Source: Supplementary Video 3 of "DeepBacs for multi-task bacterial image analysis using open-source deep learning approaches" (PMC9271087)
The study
The authors train existing open-source deep-learning networks on microscopy images of bacteria and test them on tasks such as segmentation, object detection, denoising and artificial labelling.

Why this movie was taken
It is an example of segmentation followed by tracking. Live E. coli MG1655, with no drug treatment, taken from a growing culture in LB, lie under an agarose pad and are filmed in bright field (100x oil objective) at 1 frame per min for about 80 min; a clock is printed at top left. There is no fluorescent marker. Three panels show the same field. Left: bright field. Middle: prediction of a multi-label U-Net, a network trained to detect cell cytosol and cell boundary as two separate labels (greyscale). Right: TrackMate analysis, with outlines of segmented objects coloured by the lineage assigned by the software; the short coloured lines inside them are not explained. Scale bar 10 µm.

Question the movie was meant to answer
How do the cells' size, shape and number change over time, and how do the network prediction and the tracking compare with the bright-field image?

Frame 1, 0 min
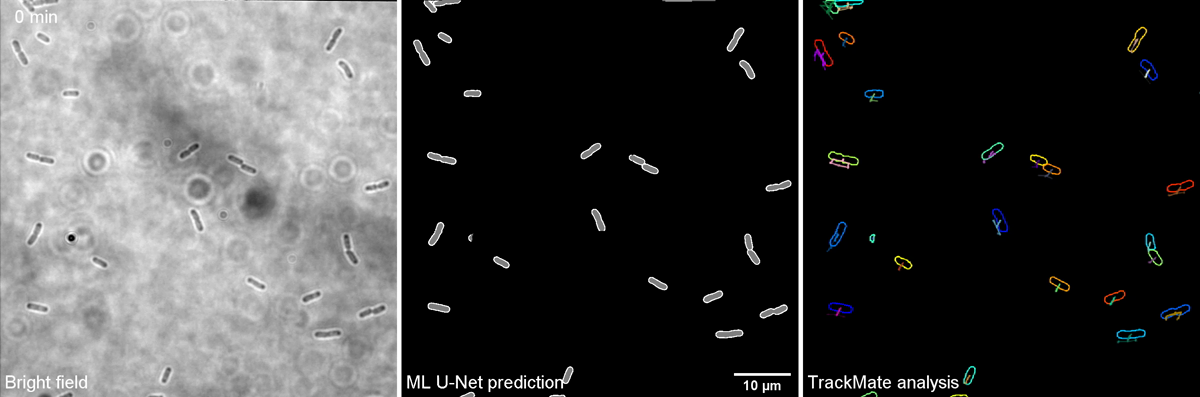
Each rod here is a single E. coli cell, seen without label because its cytoplasm refracts light differently from the agarose. In other work, such rods are known to elongate at nearly constant width by inserting new peptidoglycan along the side wall, while the chromosome replicates and segregates. An FtsZ ring at mid-cell then directs inward septum growth, and the two halves become sisters. With nutrients and no drug, repeated rounds should turn isolated cells into microcolonies; the movie tests how fast, and whether segmentation and tracking keep up.

At 0 min, roughly two dozen cells lie scattered and mostly apart, at different stages of the cycle, as expected of an unsynchronised growing culture. Short rods of about 3 µm are probably recently born, while others reach 4–5 µm. The cell at lower right in the close-up is pinched at its middle but still has continuous cytosol, so it is probably constricting. Two kinked end-to-end pairs already have a predicted boundary between them; they are probably sisters just past septation, yet TrackMate outlines each member in its own colour because their division predates the movie. The network also outlines a sliver beside a dark round particle, most likely not a bacterium. Growth cannot be judged from one frame.

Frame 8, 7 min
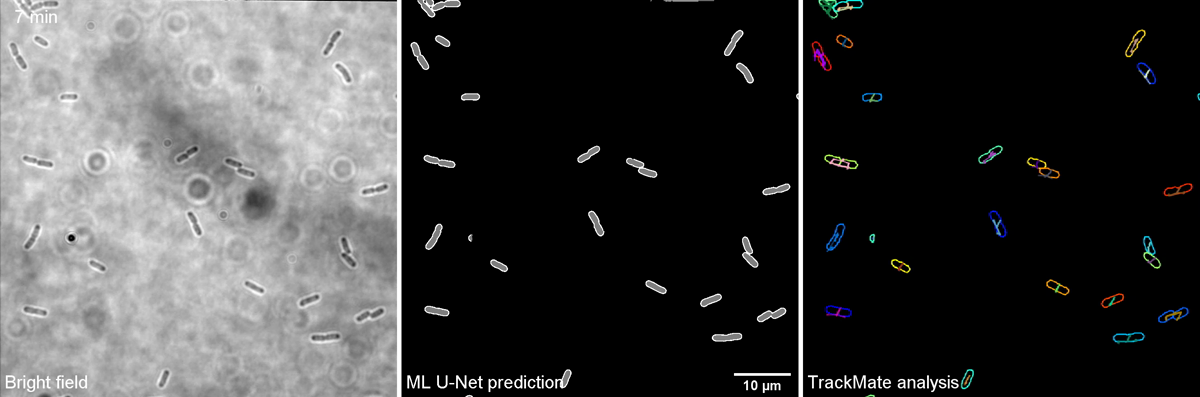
The cells are elongating, and several are building or deepening a septum, but no new separation is clear yet. Most rods in the close-up gain roughly 0.2–0.5 µm in seven minutes at unchanged width. This fits side-wall growth, although the gain is too small for a reliable rate. The pinched cell at lower right narrows further, and its halves, still parallel, begin to step sideways at the neck while its cytosol stays continuous; TrackMate still treats it as one object. Three longer cells develop clearer waists at mid-cell, probably as septal peptidoglycan synthesis draws the envelope inward.

In the kinked pair near the right edge, the angle between the sisters stays near 25°, but their touching poles begin to slip past each other, and the central end-to-end pair does the same. Probably each sister pushes on the other as it grows, with only a weak remaining link between them.

All cells shift slightly together, so this is pad or stage drift, not swimming. The dark particle and its outlined sliver stay put, strengthening the view that the sliver is a false detection.

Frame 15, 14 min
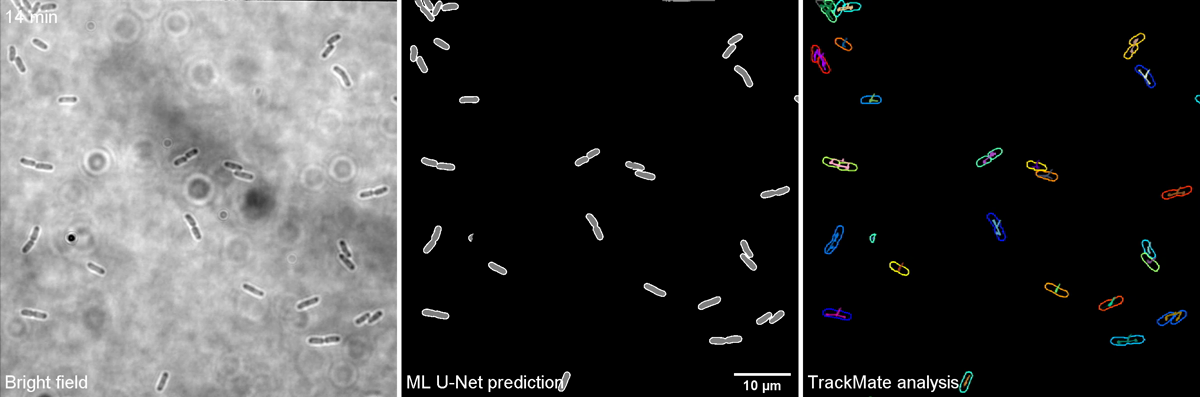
The first divisions of the movie are finishing. The constricted cell at lower right separates first: within about a minute of the last view, the network draws a boundary across its neck. Its two halves, already stepped sideways, keep shearing in parallel, and by 14 min the new poles lie beside each other. In the upper left and upper right, two waisted cells bend at the neck and follow at about 11–13 min, becoming offset pairs, while the central cell appears to be splitting at 14 min. In E. coli, amidases are known to cut the shared septal wall as the outer membrane closes. The sideways slip probably follows because the growing sisters push on each other against friction from the agarose.

TrackMate gives both halves of the new pairs one lineage colour, so it links them to their mother, unlike pairs that divided before filming.

The long waisted rod at the left edge, above the dark particle, shows a predicted boundary that comes and goes from about 10 min while its halves stay nearly in line. Two other long cells near the right and bottom deepen their waists but keep continuous cytosol, so constriction is unfinished. The shorter undivided rods lengthen only slightly at steady width.

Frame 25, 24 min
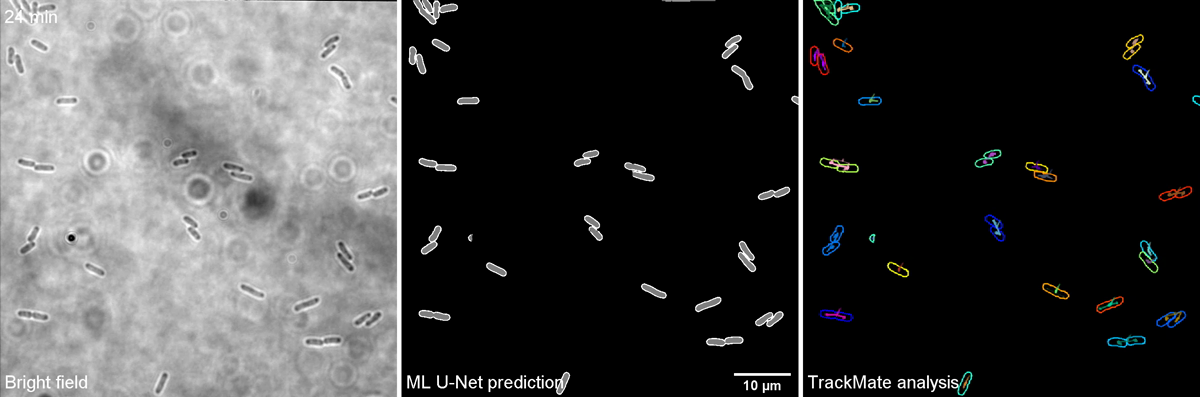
Another set of cells finishes septation, and the last step varies from abrupt to gradual. The long cell below the centre keeps a waist and continuous cytosol at 19 min, with a growing bend, and by 20 min its halves have jumped sideways out of line. Growth probably pushes on a thinning septal link until wall cutting lets it give way. The waisted cell at the left, level with the dark particle, follows more gently: already kinked at its neck, it gains a boundary at about 23 min and its halves shear apart over several minutes. The long cells near the right edge and bottom also appear to split, slowly. TrackMate keeps these halves in their mother's colour.

The central pair that began splitting earlier does most of its sliding now, so its sisters partly overlap side by side by 24 min.

The undivided rods gain roughly a tenth in length, suggesting doubling in about an hour, slower than known for LB at 37 °C; a cooler pad is one possible reason.

At 18 min in the upper left, and more widely at 21 min, several predicted cells fragment, but the rods remain in bright field and their outlines return a minute later, so this is a segmentation failure, not lysis.

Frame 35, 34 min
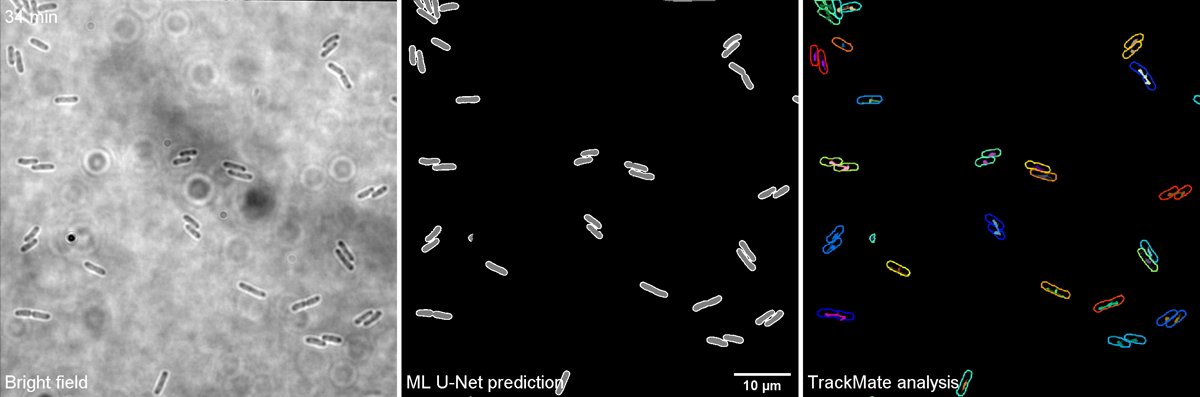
The recently separated sisters keep growing, and their growth now goes into overlap. In the pairs near the bottom and right edge, the sisters lengthen by roughly 15–20%, yet neither pair's end-to-end span changes much, because the new poles slide past each other by 34 min. Probably friction or adhesion holds the outer, old poles, so elongation drives the freed inner poles together sideways. In other work, nearly all E. coli sisters slide side by side like this on LB agar but few do on hyaluronic acid gel, which points to contact with the gel (PMC2818839). The slip is gradual, unlike the sudden jump of the cell below centre. Its course also confirms that the two late splits suspected at 24 min were real.

The long pair at the left edge, nearly in line until about 22 min, also shears apart over about ten minutes, so its slow septation is now complete.

The two undivided long rods below centre lengthen by about a tenth at steady width, still consistent with roughly an hour per doubling. The right-hand one develops a clearer waist with continuous cytosol, so septal growth is probably under way but unfinished. Few new septa close, so cell number changes little while cell mass increases.

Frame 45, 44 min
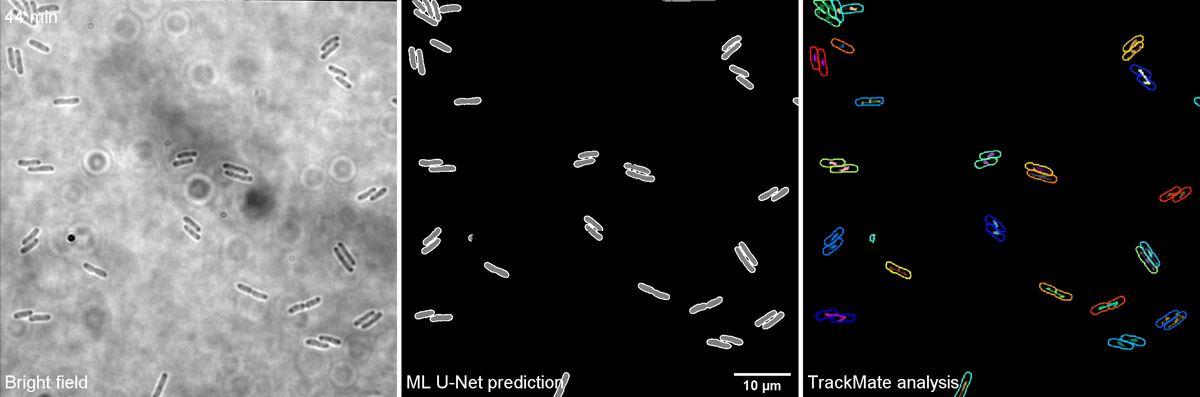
The next septa mature, and two first-generation pairs come apart, each over several minutes. Near the upper right, a bent pair gains a boundary at about 36 min and its halves shear steadily from about 34 to 40 min. At lower left, the halves stay nearly in line until about 36 min, hinge slightly, then slide from about 38 min until they lie a full cell width apart at 44 min. The septal link therefore need not snap; here growth probably displaces the halves as amidases cut the wall, or the cut poles slip only as fast as the cells lengthen. TrackMate keeps each pair in one lineage colour.

The right-hand long rod below centre narrows sharply at mid-cell. Its predicted boundary nearly crosses the neck at 42 min, but the cytosol looks continuous again by 44 min and the halves remain end to end, so closure is unproven. Its left-hand neighbour and two isolated rods, at upper left and left of centre, lengthen and show the start of waists, so they are probably beginning constriction.

Earlier pairs keep growing into overlap; those near the right edge and bottom right now lie more nearly side by side.

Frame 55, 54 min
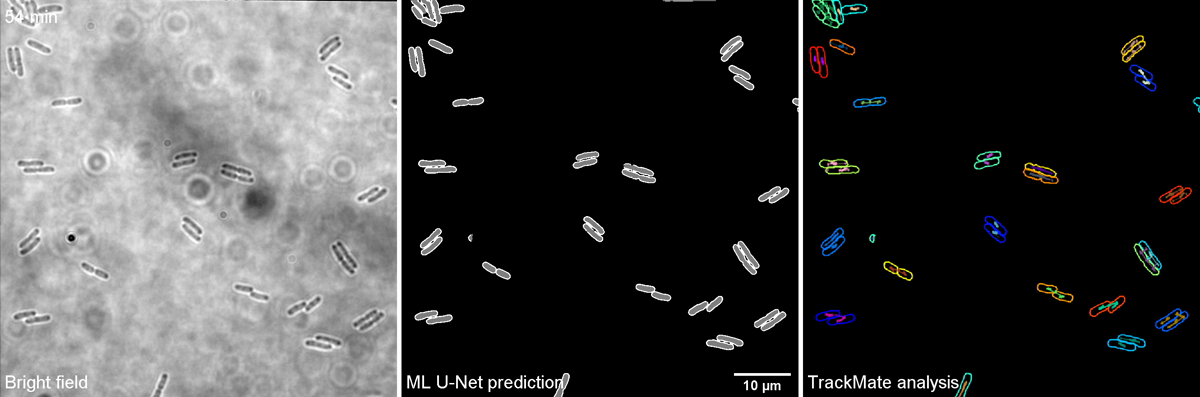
Cytokinesis finishes in the isolated rods whose waists formed earlier. Both long rods below centre come apart at nearly the same time: the right-hand one starts to step out of line at about 49 min and the left-hand one at about 50 min. Boundaries cross their necks at about 50 and 52 min, and both pairs are plainly offset by 54 min. The left-hand halves shear while staying parallel, whereas the right-hand halves also hinge by about 10°, perhaps because the last wall link gave way on one side first. The rod left of centre behaves differently: a predicted boundary crosses its neck from about 53 min, yet its halves stay in line. Septum closure and pole release are therefore probably separate steps, with a lag that varies between cells. The upper-left rod's waist deepens. TrackMate keeps each new pair in its mother's colour.

Near the right edge, the side-by-side sisters born just before filming lengthen and appear to develop mid-cell waists, probably starting their next division. That timing fits a cycle of roughly an hour. Other pairs, including the recently separated one at lower left, keep growing into overlap.

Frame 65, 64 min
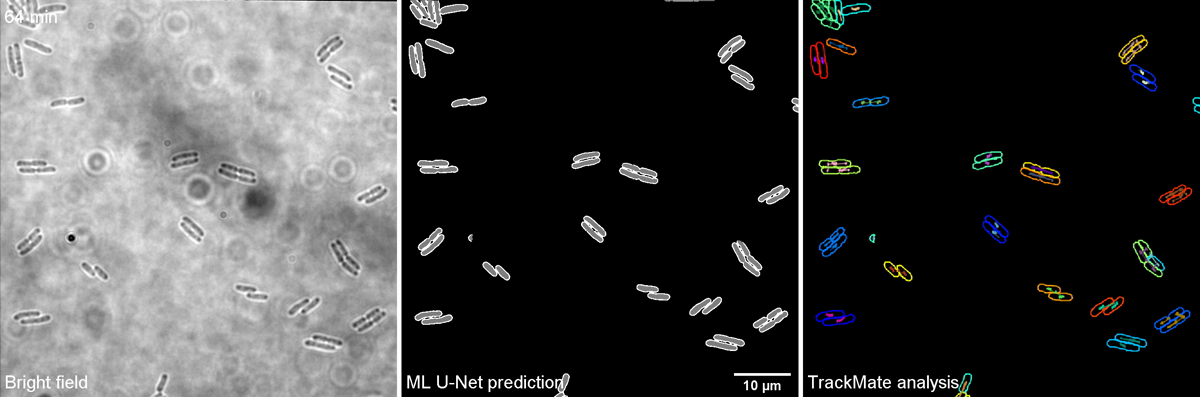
The older sister pairs are now entering their second division while the late dividers finish their first. In both side-by-side pairs near the right edge and bottom right, waists sharpen from about 57 min in both sisters and persist to 64 min, strengthening the earlier suggestion of a new round. Sisters share a birth time and often a similar birth size, which could let septa mature together, but this is not a rule: in the pair at far upper left and the one level with the dark particle, one sister is clearly waisted by 64 min and the other is not. As the right-edge pair pinches, it bends at mid-cell, perhaps because the narrowing necks yield to growth stress while the cells adhere along their flanks. The bottom-right pair carries one lineage colour, so it was born during filming, and a cycle of just under an hour is plausible.

The sisters left of centre, separated by a predicted boundary since about 53 min, stay joined in line until about 61 min, then slip abruptly past each other between 62 and 64 min. Their poles were thus released some ten minutes after the septum appeared closed. The upper-left rod pinches further but its halves remain end to end. The two offset pairs below centre slide into greater overlap, their combined span shrinking slightly, so elongation still feeds side-by-side packing.

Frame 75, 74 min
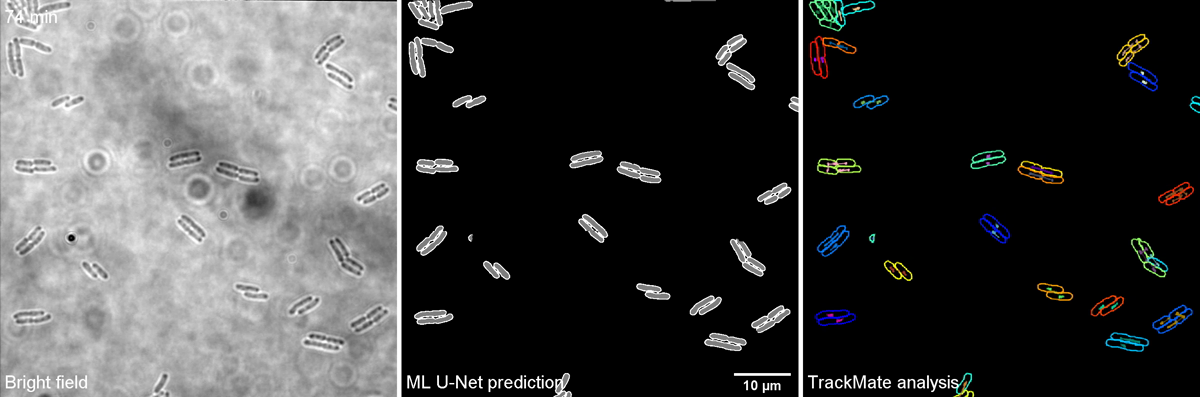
Second-generation divisions are now finishing, so the oldest pairs become compact groups of four. In the side-by-side pair near the right edge, the waists that formed earlier sharpen into boundaries at about 67–69 min, and both sisters hinge at the same level into a shallow V. Probably growth bends the weakened necks together because the cells adhere along their flanks. In the bottom-right pair, both necks also appear to close by about 69 min, but the halves stay nearly in line. If this pair came from the first division seen, its cycle took roughly an hour, matching the elongation rate. In the left-edge pair, the upper sister splits at about 71–72 min and its halves step apart, while the lower sister is still constricting, so sisters need not divide together.

The upper-left rod finally lets go: its halves begin to shift at about 66 min and are a full cell width apart by 70 min, a release spread over about four minutes.

Other pairs follow: the upper-right pair kinks at mid-cell by 74 min, and waists deepen in the paired sisters at centre and right edge. Younger pairs mainly elongate.

The ragged tip predicted on the V-shaped group is probably a segmentation error, not damage.

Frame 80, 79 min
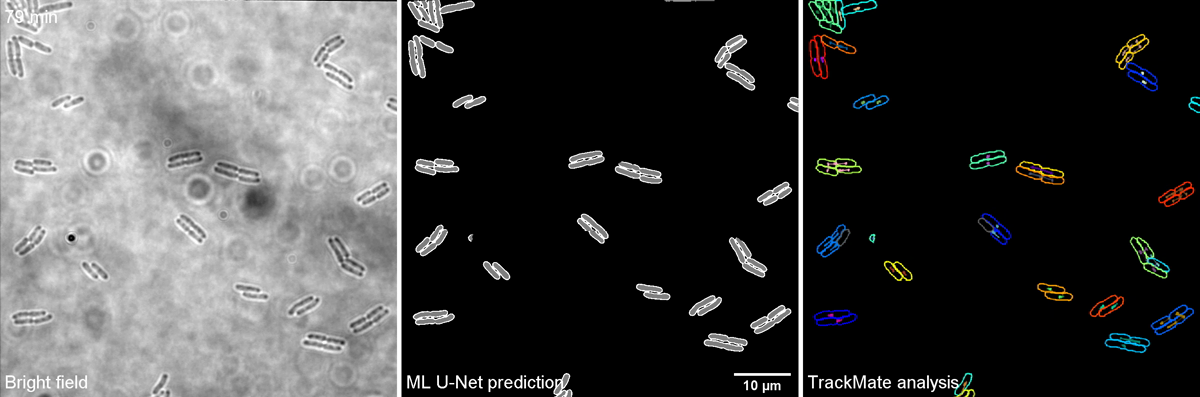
The cells keep elongating, and the side-by-side sisters carry their second round of septation a little further. In the left-edge group, the lower sister now splits at about 75 min, a few minutes after the upper one, and by 79 min one daughter has swung out of line, making four cells. The short rod at upper left, one of the smallest at the start, pinches to a thin neck and reaches its first division only now, as expected of a recently born cell. The pair right of centre lengthens by roughly 6%, matching the roughly one-hour doubling estimated earlier, and its waists stay aligned, so both septa are probably near closure. The offset pair below it keeps almost the same span, consistent with earlier growth into overlap.

The V-shaped group lengthens by about 7% and bends slightly more, which suggests that flank adhesion and agarose friction keep the four cells together after division.

TrackMate gives part of two pairs grey outlines at 79 min. These are probably newly split objects not yet linked to a lineage; similar grey outlines flicker elsewhere earlier, so they do not prove division.

Over the movie, most scattered rods have become pairs or compact fours, out of step because they began at different cycle stages.

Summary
Each E. coli rod lengthens at nearly constant width, constricts at mid-cell and separates into two sisters that grow again. In other work, side-wall peptidoglycan synthesis drives elongation, FtsZ organises the septum, and amidases free the new poles; none of these is labelled here.

At 0 min, roughly two dozen mostly scattered rods are at different cycle stages. First-generation septa finish throughout the movie, from about 8 min (lower right) to about 70 min (upper left), and the shortest rod at upper left is only closing its septum at 79 min. Pole release ranges from abrupt, within one or two minutes in two cells, to a gradual shear lasting three to ten minutes in most. The freed sisters grow past each other, so elongation produces side-by-side pairs rather than chains. From about 54–64 min, older pairs form waists again. By 67–79 min, several are becoming compact fours, with some septa still unfinished. The predicted area of 14 groups doubles in 49–62 min, and one pair divides again about an hour after birth. No lysis or filamentation is seen.

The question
The movie answers it clearly in kind but only partly in numbers. Cells lengthen, pinch and divide, and most single rods become pairs or fours (0, 14, 44, 64 and 79 min), so cell number at least doubles; predicted area rises about 2.7-fold, including some growth in from the edges. Predicted width stays at 1.2–1.3 µm while single rods double in length, but sizes rest on the network's outlines.

The network follows the rods well and draws most new septa, with lapses: a sliver beside the dark particle throughout, fragmented cells at 18 and 21 min, septal boundaries that flicker on and off before they persist, and a ragged tip on the V-shaped group from about 63 min. TrackMate mostly keeps daughters in their mother's colour, but it separates probable sisters born before filming, keeps the sliver as an object and leaves some objects grey, briefly during the movie and at 79 min. Without manual annotation, accuracy cannot be scored.

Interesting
First, pole release may lag septum closure by a variable time: the rod left of centre shows a steady boundary from about 53 min, yet its halves stay in line until about 61 min and then slip within about two minutes, whereas in the two rods below centre boundary and slip come together at about 49–52 min. Amidase activity or mechanical load could differ. Confidence is moderate, because bright field cannot show closure. Photobleaching a cytoplasmic reporter would date sealing, and amidase mutants would test release.

Second, sisters slide into overlap while the pair's span barely changes, suggesting that their old poles are held in place. The sliding is clear; the cause is a guess here. In other work, about 95% of sisters slide on LB agar but very few on hyaluronic acid gel, and loss of the lipoprotein Lpp disturbs the pattern (PMC2818839), which supports contact with the gel. Repeating this movie on such a gel, or with an lpp mutant, would test it.

Third, sisters differ in how closely they keep time. In the right-edge and bottom-right pairs they form waists together and at the same level (57–69 min), and the right-edge group bends there into a V; in the far upper-left pair and the one level with the dark particle, one sister constricts well before the other. Similar or unequal birth size could explain the difference, and flank adhesion the bend. Confidence is moderate, as few pairs are followed. FtsZ imaging in many sisters, with birth lengths measured, would test this.

